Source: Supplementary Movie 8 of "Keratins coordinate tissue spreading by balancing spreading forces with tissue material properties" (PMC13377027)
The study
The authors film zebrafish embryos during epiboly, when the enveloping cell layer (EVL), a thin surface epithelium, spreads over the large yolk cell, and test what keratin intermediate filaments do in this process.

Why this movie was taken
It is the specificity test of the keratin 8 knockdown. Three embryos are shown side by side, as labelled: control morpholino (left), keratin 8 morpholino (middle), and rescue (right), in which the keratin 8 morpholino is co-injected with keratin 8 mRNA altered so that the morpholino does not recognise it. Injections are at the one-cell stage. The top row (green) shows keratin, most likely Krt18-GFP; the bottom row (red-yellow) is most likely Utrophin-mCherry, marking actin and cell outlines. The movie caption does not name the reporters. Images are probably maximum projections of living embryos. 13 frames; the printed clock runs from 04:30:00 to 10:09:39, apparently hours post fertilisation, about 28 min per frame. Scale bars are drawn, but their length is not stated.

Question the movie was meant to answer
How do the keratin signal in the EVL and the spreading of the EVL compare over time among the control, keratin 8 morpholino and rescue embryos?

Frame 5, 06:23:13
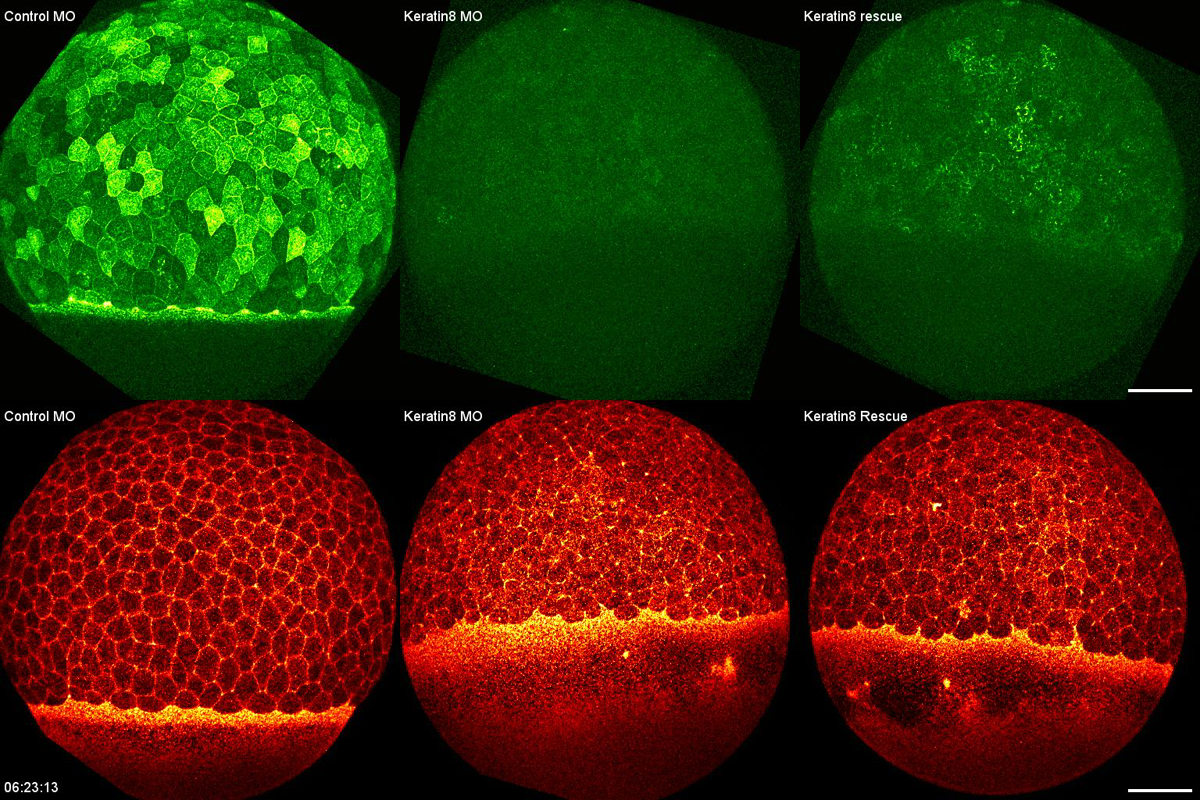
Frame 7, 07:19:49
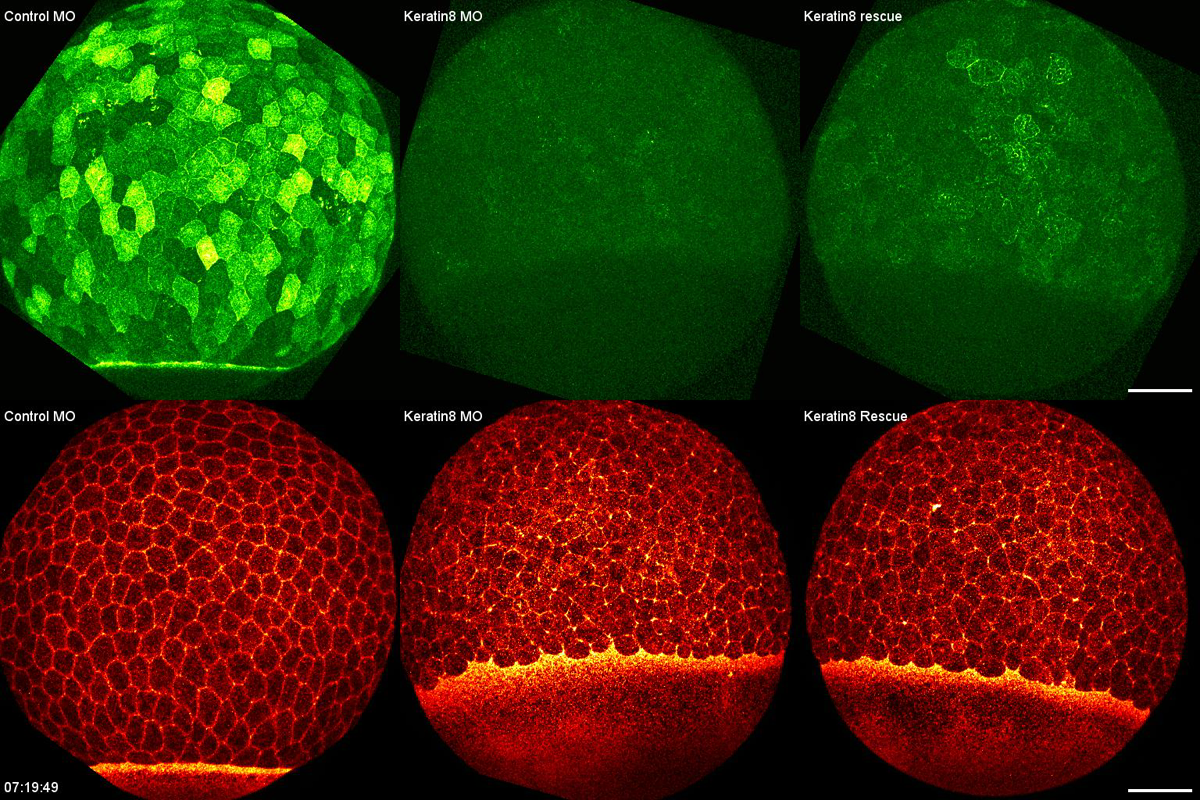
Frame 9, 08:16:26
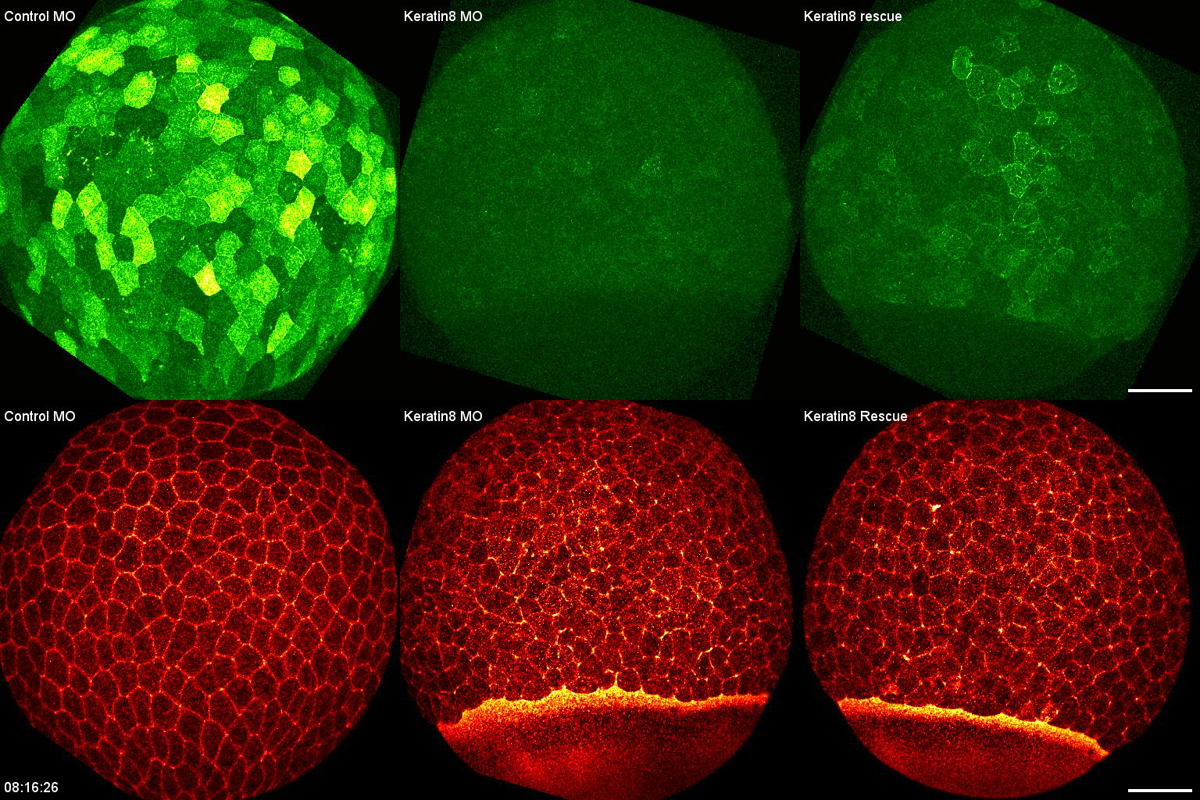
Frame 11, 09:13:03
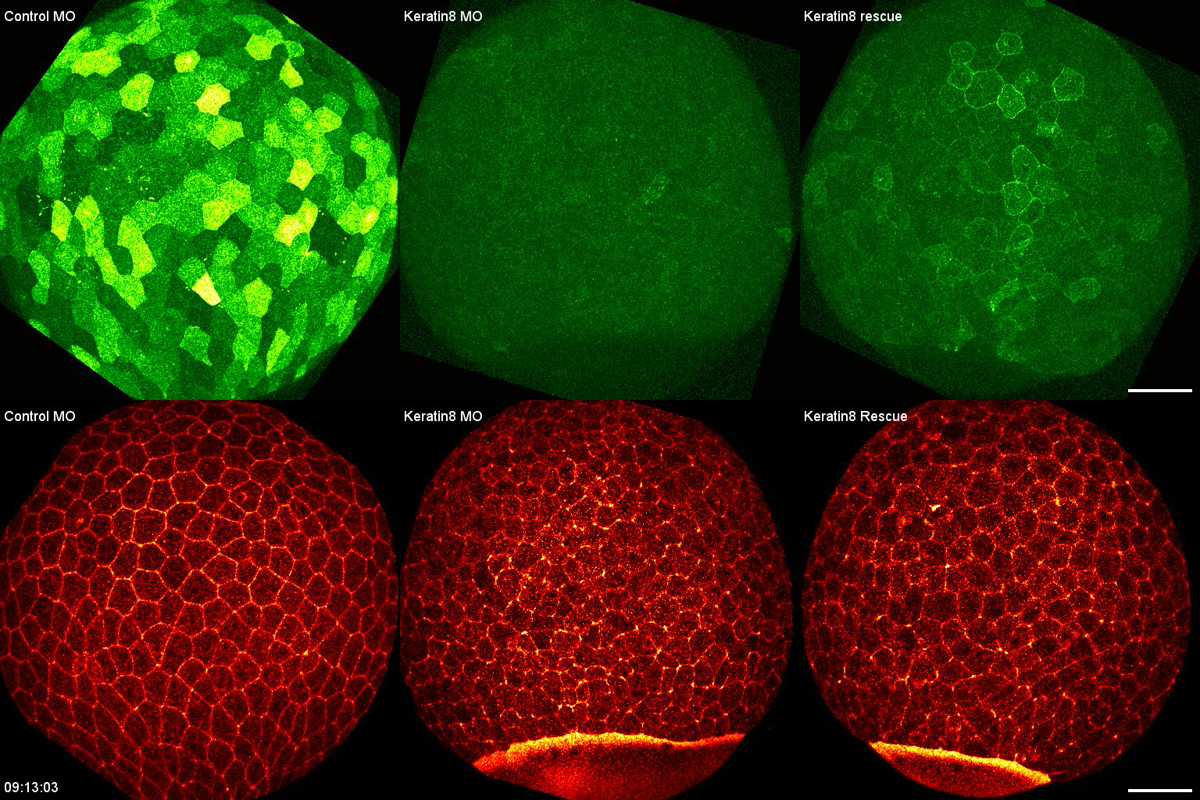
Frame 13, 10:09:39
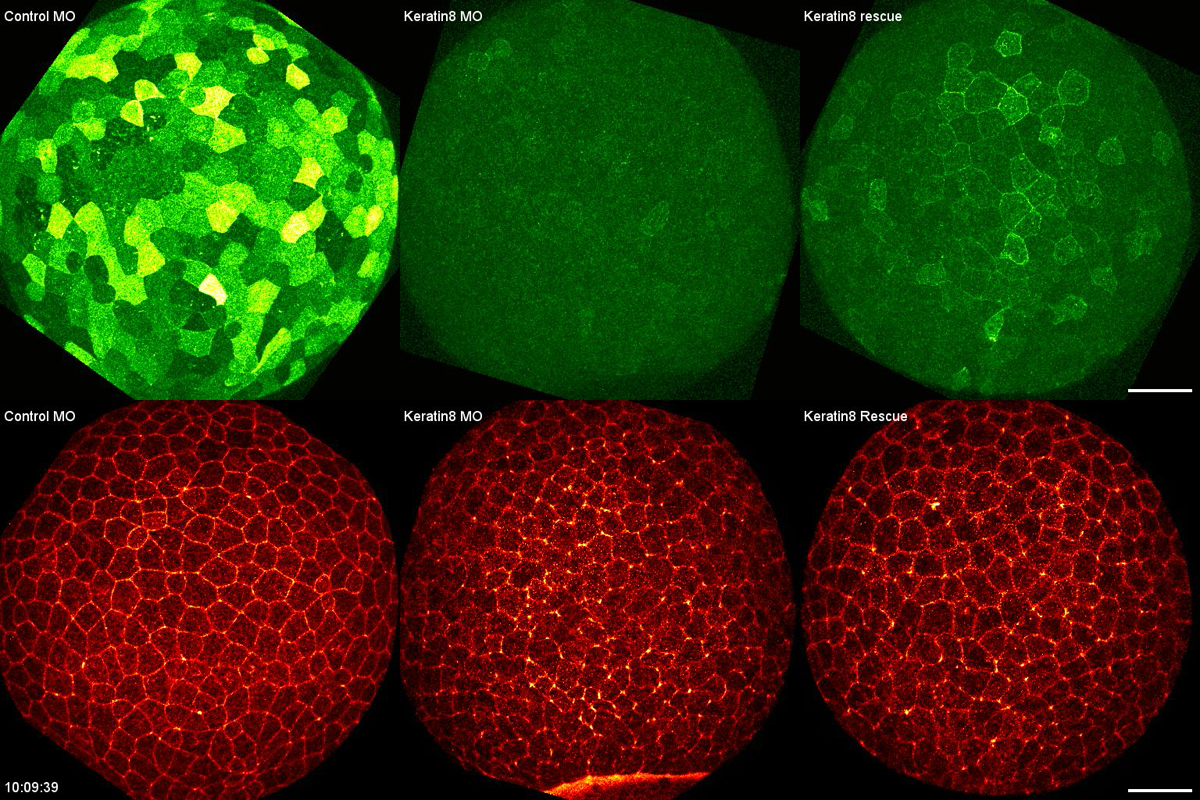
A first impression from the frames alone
Junctional Utrophin stays punctate in keratin-poor embryos even when their margins reach the control's position. Seen: at 07:19, with a small vegetal opening left, control EVL outlines are mostly smooth and continuous. At roughly similar margin positions (rescue about 09:41, morphant about 10:09) outlines are more broken, with bright spots, many at cell corners in the rescue. Simple delay therefore explains this less well than it explains margin scalloping. Inference: keratin loss may change how actin is held at junctions and vertices. Projected deep cells, reporter level and embryo tilt remain alternatives.

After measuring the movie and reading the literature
Keratin-poor skin layer keeps actin mainly at corners
In the one keratin 8 knockdown zebrafish embryo shown, an actin marker stays bright at cell corners but is weaker along cell sides even once the spreading skin layer has reached the control's position, and the one embryo given keratin 8 back lies in between.

What cannot be settled comes first. The movie holds one embryo per condition; surface-only stacks and a membrane denominator are not available; and the only internal test of keratin as the cause came out negative.

During epiboly the EVL stretches over the yolk and its outlines carry actin. The first reader saw spotty, broken outlines in the morphant and rescue even when their margins reach the control's position. The pattern is visible. With margins matched to control frame 7, the corner-to-edge Utrophin ratio is 1.51 in the control, 1.92 in the rescue and 2.72 in the morphant; at least 9 of 12 tiles in each of the latter two exceed the control's upper quartile. Corners are about equally bright (187, 196, 213), but edges carry 124, 102 and 78. So it is chiefly an edge deficit, not extra spots. Degrading the control's contrast and adding noise does not raise its ratio (1.52-1.68), though the added noise did not fully reproduce the morphant's grain. Brokenness itself exceeds the degraded control in the morphant but not clearly in the rescue.

Delay contributes but is not enough. Early control frames are also corner-weighted (about 1.95) and even out. The rescue declines late, to 1.74-2.11 depending on region. At matched cell area both keratin-poor embryos still exceed control. The order is not perfect: in the animal box the morphant at frame 12 (1.86) is below the rescue (2.08).

Is keratin responsible? Untested beyond the order of three embryos. Within the mosaic rescue, edges between keratin-brighter cells were not stronger after position correction (rho -0.05 to -0.22 in 5 of 5 frames). A tissue-wide effect or a poor reporter remains possible. A second morphant (krt4/8, Movie 11) shows corner spots with faint edges by eye and lower edge excess in 3 of 3 frames, but its ratio is mixed in sign, so it does not count as a repeat.

The paper reports loss of junctional E-cadherin, Occludin and plakoglobin before rupture (Fig. 3). Its rescue figure, Supp. Fig. 3, shows keratin and speed only. I found no corner-versus-edge actin analysis in what I read. Nearest in print is the syne2b mutant EVL, with a weak belt and clustered F-actin; rab25 mutants were measured the same way. What is left as new is the association with keratin 8 loss, in one embryo, with the course over time. Tilted or slack junctions and reporter differences remain live rivals. The decisive test is surface-extracted corner and edge signal against a membrane marker, in several embryos per condition at matched epiboly.

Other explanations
1. Optics, reporter level, tilt or display scaling between three embryos. FOR: n = 1 each, colour-mapped compressed projections, scaling unstated, noise control not fully matched. AGAINST: interiors (106 / 97 / 87) and vertices are similar, and lowering contrast does not raise the ratio. Probability 0.22.
2. Cell shape: rounder, bulging cells with slack or tilted junctions whose projected edges dim. FOR: scalloped margins, rounder cells. Untestable on projections. Probability 0.18.
3. Developmental delay alone. FOR: early control is corner-weighted too; the rescue falls towards control late. AGAINST: at matched margin both remain higher; at matched cell area (about 390-400 px) control f5 is 1.66, morphant f9 2.13, rescue f7 2.39. Probability 0.15.
4. Deep-cell signal. AGAINST: spots lie on segmented EVL corners. Early haze is plausibly deep cells and limits the early frames. Probability 0.05.

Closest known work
NEAREST, opened: PMC8248263 - MZsyne2b zebrafish EVL has a weak cortical F-actin belt with F-actin concentrated at multiple-cell contact regions, delayed epiboly and loss of integrity. Same tissue and very similar picture; different gene, fixed phalloidin.
PMC8034978 (opened) - bicellular and tricellular F-actin quantified in stage-matched MZrab25 EVL, with reduced cortical actin and delay; same kind of measurement, different cause.
PMC8932528 (opened, passages) - plectin loss alters the keratin-desmosome network and raises junction tension in cell sheets.
PMC4090201, PMC11888364 (abstracts only) - desmosome loss changes adherens junctions; actin crosslinking at tricellular junctions.
PMC13377027 (source, opened) - junctional protein loss in krt4/8 morphants.
LEFT AS NEW: only the association with keratin 8 knockdown, its change over time in live embryos, and the partial shift in one rescue embryo.

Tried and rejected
Continuity as the headline measure: sensitive to contrast and noise, and does not separate the rescue from degraded control. "Rescue is merely late": my first version leaned on one box (1.74); other regions at f13 are 1.85-2.11 and matched cell area argues against it, so withdrawn. Morphant f5-7 in the central box: bright margin intrudes. Movie 11 automatic ratio: unreliable and mixed in sign. Patch persistence: 0.47 morphant vs 0.66-0.69, not interpreted; it gives no support for long-lived spots. Mosaic keratin test: no positive link, rho negative in 5 of 5 rescue frames; raw quartile means without position correction ran the other way (higher in keratin-bright cells), so position matters.

